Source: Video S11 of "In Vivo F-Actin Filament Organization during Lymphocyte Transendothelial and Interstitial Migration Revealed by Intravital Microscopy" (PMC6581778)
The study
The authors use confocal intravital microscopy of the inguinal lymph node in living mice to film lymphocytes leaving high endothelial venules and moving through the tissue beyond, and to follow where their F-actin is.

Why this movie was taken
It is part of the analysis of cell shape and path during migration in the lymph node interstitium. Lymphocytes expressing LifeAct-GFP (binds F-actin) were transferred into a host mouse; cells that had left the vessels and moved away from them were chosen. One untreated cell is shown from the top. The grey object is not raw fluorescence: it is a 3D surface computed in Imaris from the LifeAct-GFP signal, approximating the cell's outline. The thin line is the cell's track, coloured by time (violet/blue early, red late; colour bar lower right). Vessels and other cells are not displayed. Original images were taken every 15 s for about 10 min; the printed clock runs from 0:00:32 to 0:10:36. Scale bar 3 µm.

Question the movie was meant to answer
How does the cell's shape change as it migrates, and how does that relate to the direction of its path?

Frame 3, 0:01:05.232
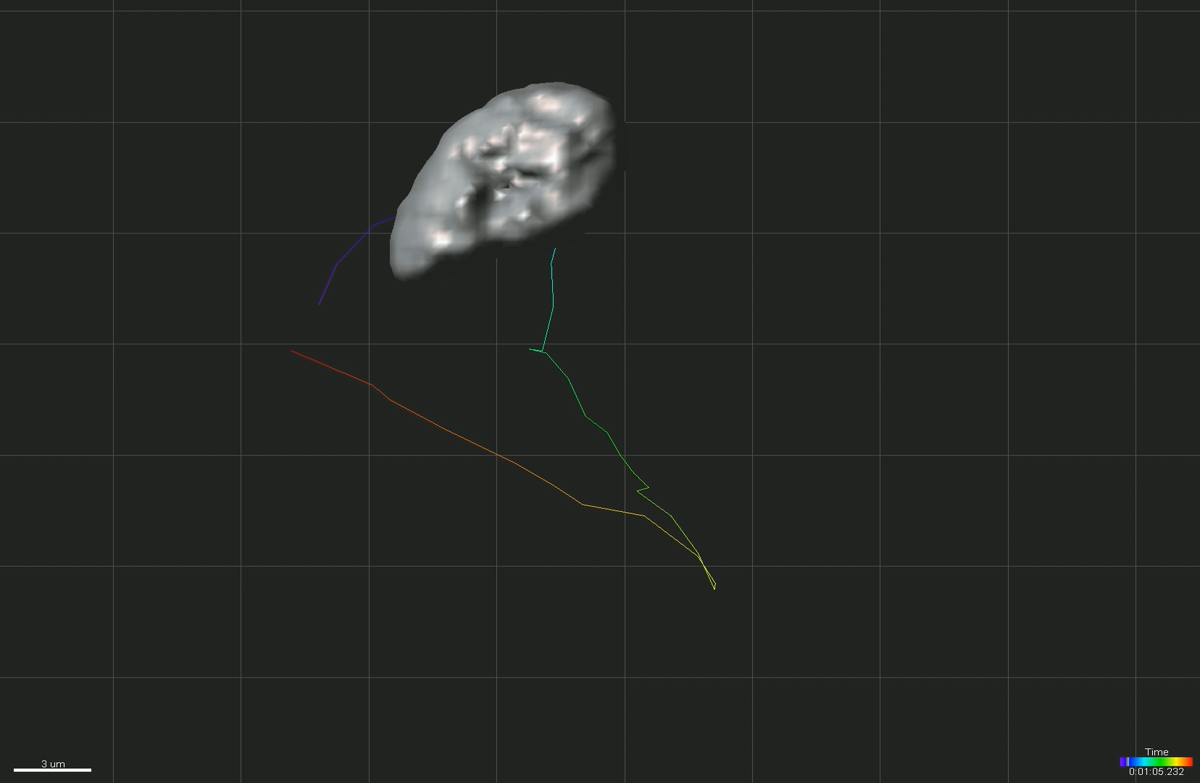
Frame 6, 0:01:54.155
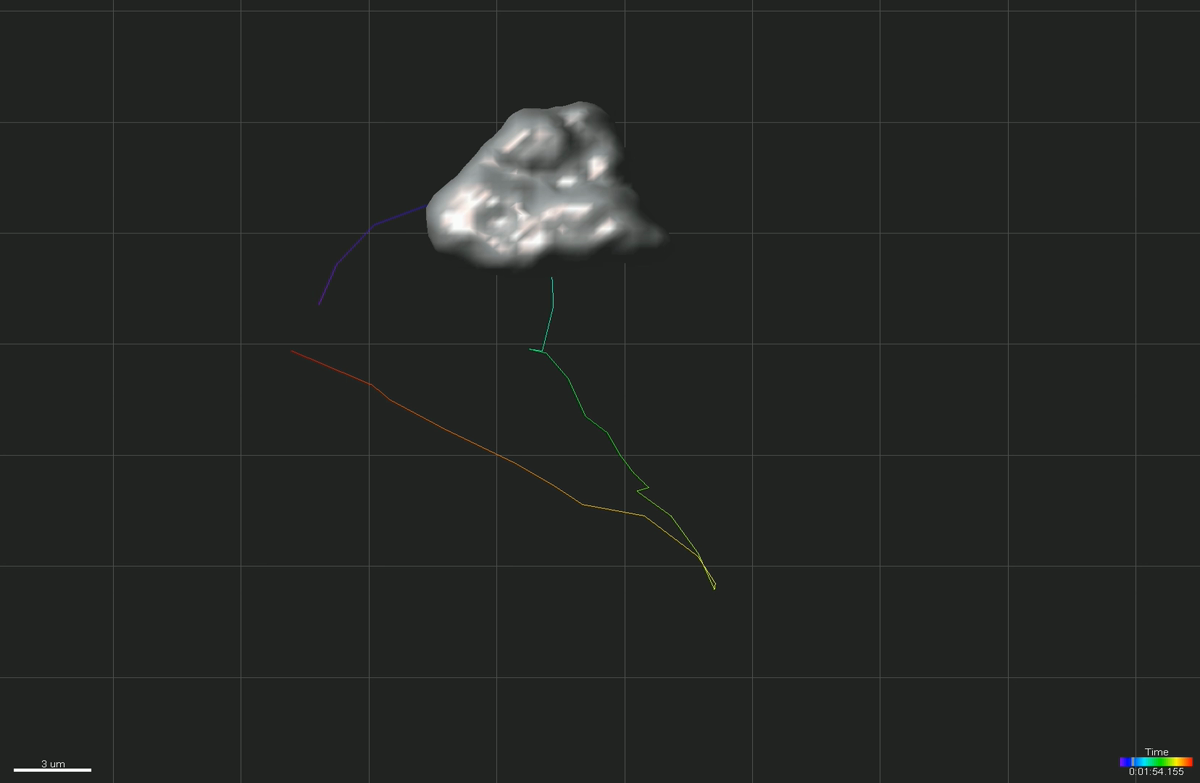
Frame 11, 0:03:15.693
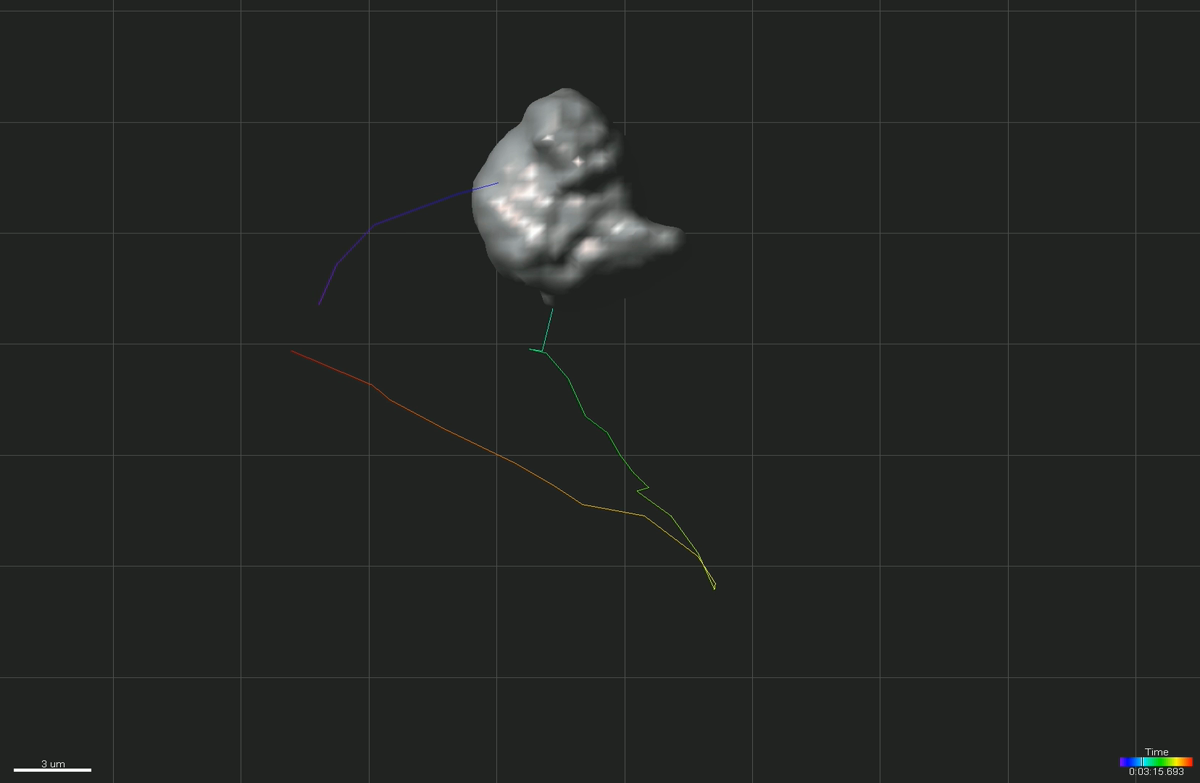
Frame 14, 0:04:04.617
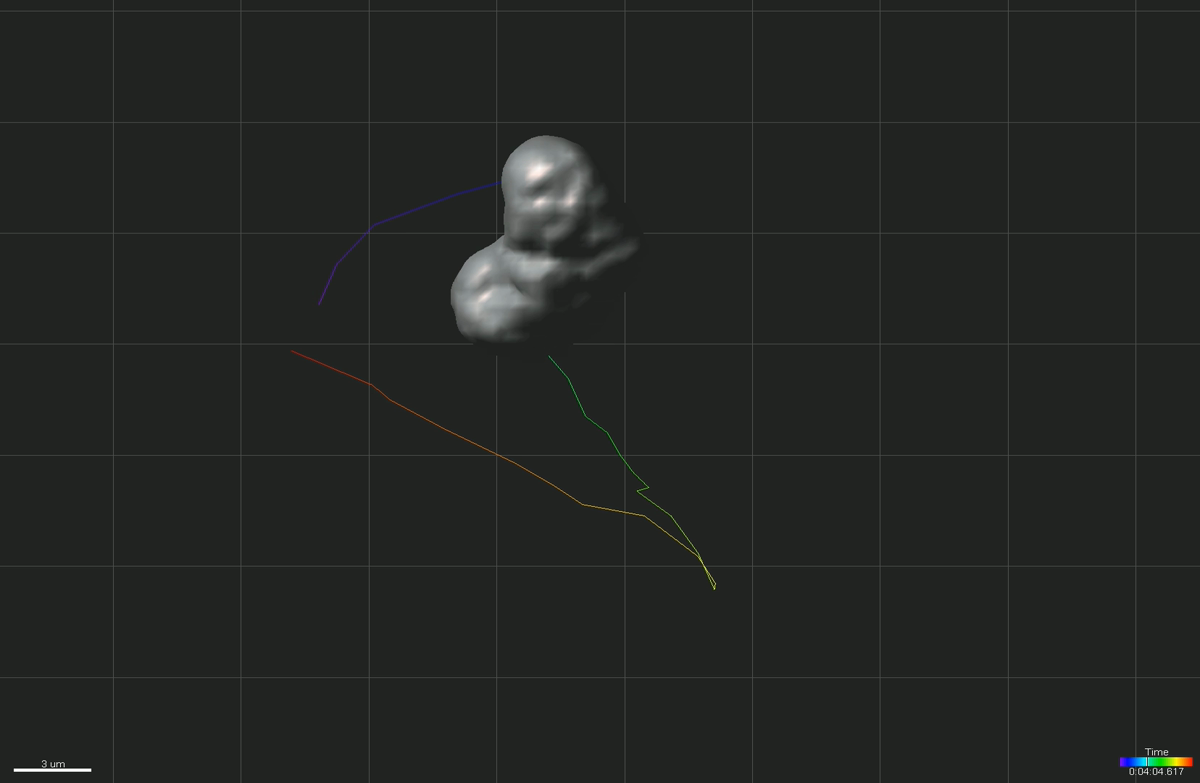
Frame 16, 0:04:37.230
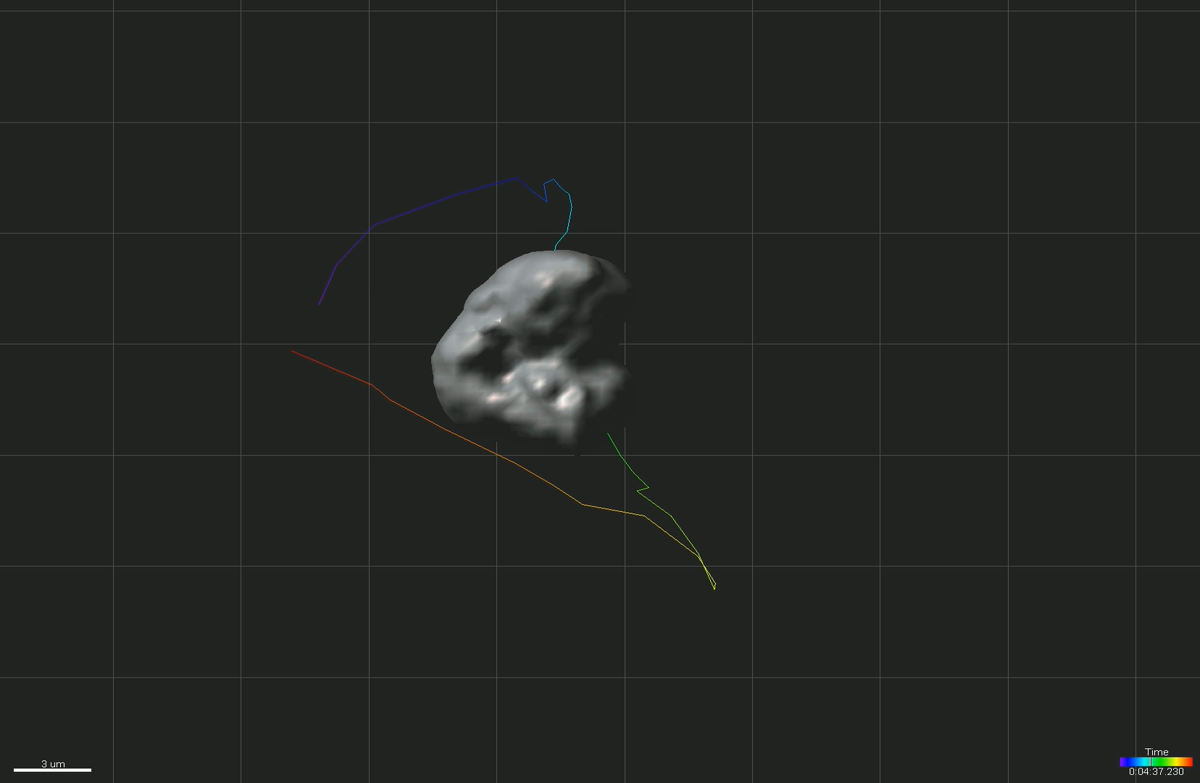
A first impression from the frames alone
A side spike stays nearly fixed in the tissue for about two minutes while the rest of the cell remodels around it. Seen: from 1:54 to 4:04 the spike's tip stays within roughly 1-2 µm of one place in the fixed view. Meanwhile the cell grows and withdraws a lobe opposite, rounds its rear, swells a new front and shifts its body. The spike is shaded at frame 10 and clear again in the same place at frame 11. It never becomes the front, and it shrinks just as the cell commits to a new heading. The notes treat it as a losing exploratory protrusion, but such probes are expected to wander or retract. Inference: it may be an anchor, such as an adhesion to a reticular fibre or a contact with another cell, that holds the lymphocyte in place so that release ends the stall. A process caught passively in a side gap would look the same.

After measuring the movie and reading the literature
Side spike during a pause: anchor not shown
While one lymphocyte paused before turning, a pointed bump on one side stayed within about two micrometres of the same place, but it shrank and regrew and the pause began without it, so this one case does not show that it was an anchor.

Tests that would settle an anchor cannot be run here: nothing at the spike's tip is displayed, the view is a projection, and there is one spike in one cell with one release. The anchor is therefore unsupported, not excluded.

A lymphocyte in a mouse lymph node enters moving right, slows for about three minutes, then leaves downward. The first reader saw a side spike fixed in the tissue during the slow phase. The spike is real. Because the shaded side of the rendered surface is one grey level darker than background, its outline can be followed in shade. In frames 6 to 14 all nine tip positions lie within 1.2 µm of their mean, while the cell's centroid shifts 2.26 µm; of 24 sectors around the cell, those on the spike move least.

It is not one lasting structure. Its length falls from 1.65 to 0.47 µm at frame 10, recovers to 0.86, and is about 0.3 µm at frames 13 and 14, although a narrow shaded point can still be seen by eye there. At frame 10 the full outline is blunt, so the spike is not just shaded. Steadiness also depends on the measure: through frame 12 a neighbouring sector without the spike is as steady, and another tip definition makes the tip follow the body.

Timing gives mixed evidence. Of 11 consecutive slow intervals, 5 start without the spike, including the first three. Against my reading, a longer spike goes with a smaller next step (rho -0.65, p 0.058, nine frames), the spike's loss coincides with the release, and 0 of 11 overlapping slow windows in one other movie had a sector as steady; with the other definition that movie comes close.

The simplest account, inferred, is that the former leading side extended, failed, regrew and withdrew while the cell chose a perpendicular direction. A gap between neighbours would look the same.

The paper already says that cells extend pseudopods that do not become the path and round up at turns. Figure S5 appears to show this cell only from frame 14. Neutrophil-like cells make more pseudopods when turning, dendritic cells retract losing protrusions, and T cells can pause without external contacts. What is left is one losing protrusion that stayed in place unusually well, in one cell.

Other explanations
1. Adhesive anchor to a fibre or cell (about 12%). For: steadiest sector over frames 6-14, length against next step rho -0.65 (p 0.058), release coincides with loss (1 event). Against: slowing starts without it, frame 10 blunt, fading before release. A thin contact below the surface threshold could survive these gaps.

2. Entry into, or passive trapping in, one gap between neighbours (about 15%). For: re-extension at about the same place. Against: nothing specific; neighbours are not displayed, so it cannot be separated.

3. Surface or threshold effect as the whole cause (about 8%). Raw outlines in Figures S4 and S5 are ragged, and lengths at frames 10 and 12-14 are under 1 µm. Against: over 1 µm in frames 6 and 7, and seen at several openings. Tissue was described as firmly held.

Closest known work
Nearest: PMC6581778 (source, opened by passages): same cell and pseudopods that do not become the path; no tip tracking. Left as new: only that one such protrusion stayed within about 2 µm in one cell.
PMC5614560 (opened by passages): neutrophil-like cells in collagen; ephemeral pseudopods, more and larger at turns. Differs: cell type, in vitro, no fixed tip.
PMC7265309 (opened by passages): dendritic cells enter several channels and retract all but one; failed retraction stalls them through entanglement or unresolved adhesion. Differs: cell type, stalls follow perturbation.
PMC5747518 (opened by passages): T cells pause with Ca2+ signals, also without external contacts. Differs: no shape analysis in the passages read.
PMC4865483 (review, opened by passages): lymph node T cell movement partly LFA-1-dependent, partly anchorage-independent; no stationary spike in the passages read.
PMC12307229 (opened by passages): dendritic cell actin pools; not close.
PMC2933709 (abstract only): reticular network as possible footholds.

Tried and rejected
First outline had holes and was replaced. Lit surface only: tip rms 1.11 µm, largest pair 3.35 µm, since frame 10 has no lit tip; its length measure is unreliable. A curvature detector found the tip in 5 of 9 frames (6-9, 12). A fixed-direction tip gave a different tissue-versus-cell answer. Longest protrusion in any direction does not predict the next step (rho -0.04). My earlier claims that the right edge was steady "before" the spike from windows 3-11 and 4-12 are withdrawn: those windows include spike frames. The second slowing as "without the spike" is narrowed: a right-side protrusion of 0.94 µm is present at frame 18, lower down with the moved cell. Searches listed no direct match for a stationary side protrusion in lymph node lymphocytes.

